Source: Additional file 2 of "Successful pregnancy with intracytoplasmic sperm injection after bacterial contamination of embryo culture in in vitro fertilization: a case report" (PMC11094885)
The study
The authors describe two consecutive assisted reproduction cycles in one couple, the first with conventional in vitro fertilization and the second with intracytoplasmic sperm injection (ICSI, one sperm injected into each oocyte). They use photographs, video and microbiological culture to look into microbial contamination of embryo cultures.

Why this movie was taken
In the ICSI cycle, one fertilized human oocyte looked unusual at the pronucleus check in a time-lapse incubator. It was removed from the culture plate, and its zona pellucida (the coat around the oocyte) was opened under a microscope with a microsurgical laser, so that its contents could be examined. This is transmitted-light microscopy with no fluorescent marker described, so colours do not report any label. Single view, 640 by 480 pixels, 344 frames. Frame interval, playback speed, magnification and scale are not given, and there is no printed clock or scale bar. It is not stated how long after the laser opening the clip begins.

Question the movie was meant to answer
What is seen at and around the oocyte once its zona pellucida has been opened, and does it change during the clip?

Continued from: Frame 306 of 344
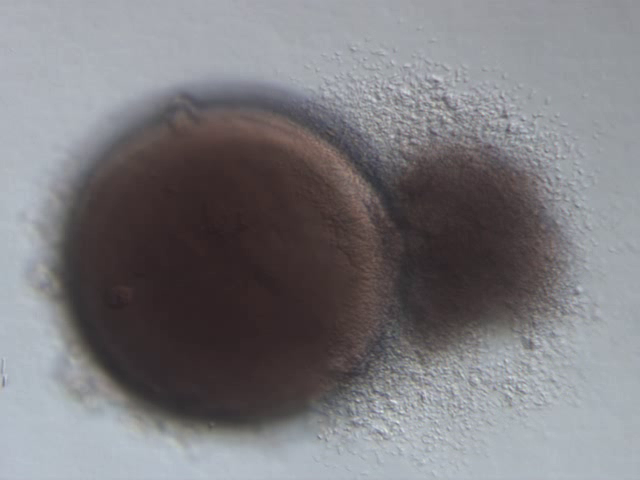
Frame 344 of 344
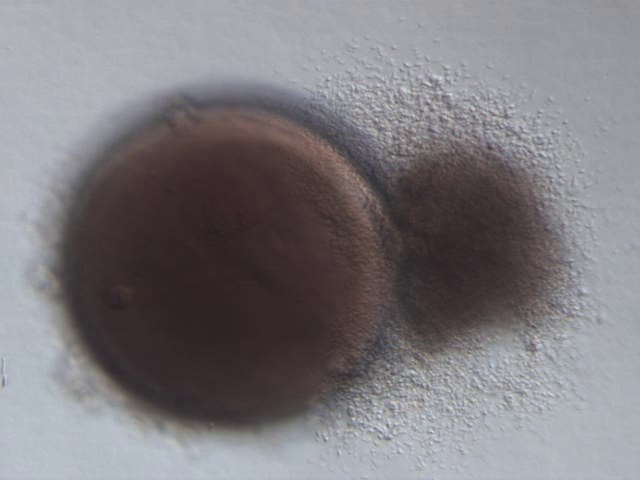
The released cells are still spreading away from the mass, by up to about one grain width on the far side and somewhat less above and below, as fast as at the start. The oocyte and the remnants on its zona stay still, so this is not a specimen shift. The swimmer that came in from the medium threads farther into the upper fringe and is lost among the other grains, so motile cells move in both directions across the cloud's edge.

The oocyte neither deflates nor clears. The mass keeps nearly the same outline, and its dense core is darker than at the start even after continuous loss at its edge, so slow discharge from the oocyte probably feeds it. By the end, the fringe is separate grains of similar size, with no sign of lysis or fusion.

Over the whole clip, the opened oocyte is seen beside a dense, cohesive mass that sheds a slow cloud of rod-like grains, a few of which swim. Motile rod-shaped bacteria are the best explanation for the swimmers and probably for most of the mass, perhaps mixed with degenerate ooplasm; staining or culture would be needed to name them.

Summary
The zona pellucida normally encloses the egg and excludes most microbes, but ICSI carries a needle and sperm across it. In the authors' companion time-lapse, probably of this same oocyte, granular material fills the perivitelline space, then the contents darken and swell about 1.4-fold in diameter within about 13 hours; the authors label it bacterial proliferation. Here the laser-opened oocyte is dark, with no discernible pronuclei. From frame 1 a dense granular mass lies against one side, fringed by hundreds of small grains, many rod-like. It probably left through the breach before the clip began, although the hole is not resolved.

Two things happen throughout. The cloud expands slowly and steadily in all directions, fastest on the far side after the first stretch, at roughly 7 to 10% in area per 100 frames. And a few rods swim: one circles and enters the fringe (1 to about 65), one runs along the oocyte's edge (1 to about 50), others leave above (90 to 112), below (177 to 180) and on the far side (199 to 217), and one swims in from the medium (about 252 to 323). Between 181 and 306 focus changes hide much of the slow spread from the eye, but it does not stop. The oocyte never visibly deflates or clears. Real time is unknown, so no rate in seconds can be given.

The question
Around the opened oocyte are a dense, particle-rich mass and a fringe of discrete, similar-sized short rods and grains. They do change: the fringe spreads outward all through the clip while the mass keeps its outline, and individual rods swim more than ten times faster than the crowd drifts, some of them against it. Inert granules, yeast and non-motile microbes cannot do that, so motile rod-shaped bacteria are present and probably make up most of the released material. Degenerate ooplasm may be mixed in. I see no burst, division or lysis. The movie cannot name the species or show how they entered.

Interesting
First, only a few rods swim while the great majority move slowly together (circling rod, 1 to 45; outward swimmer, 199 to 217). Packing, a sticky matrix or exhaustion could hold the rest. Confidence is high that some swim, low about why the others do not. Diluting the cloud, with a viability dye and matrix stain, would separate these.

Second, the mass keeps its outline and its core darkens while cells stream from it (1 to 344). This suggests slow discharge from the swollen oocyte rather than a heap merely slumping. Confidence is moderate, because thickness and focus also affect darkness. Side views and tracking from the moment of opening would test it.

Third, the oocyte stays round with no clear perivitelline space, and the companion movie shows granules filling that space first. Bacteria may therefore have multiplied beneath the zona before the zygote was overwhelmed. Confidence is moderate, because the link between the movies is probable, not shown. Optical sections with membrane and DNA dyes would show whether an oolemma remains.

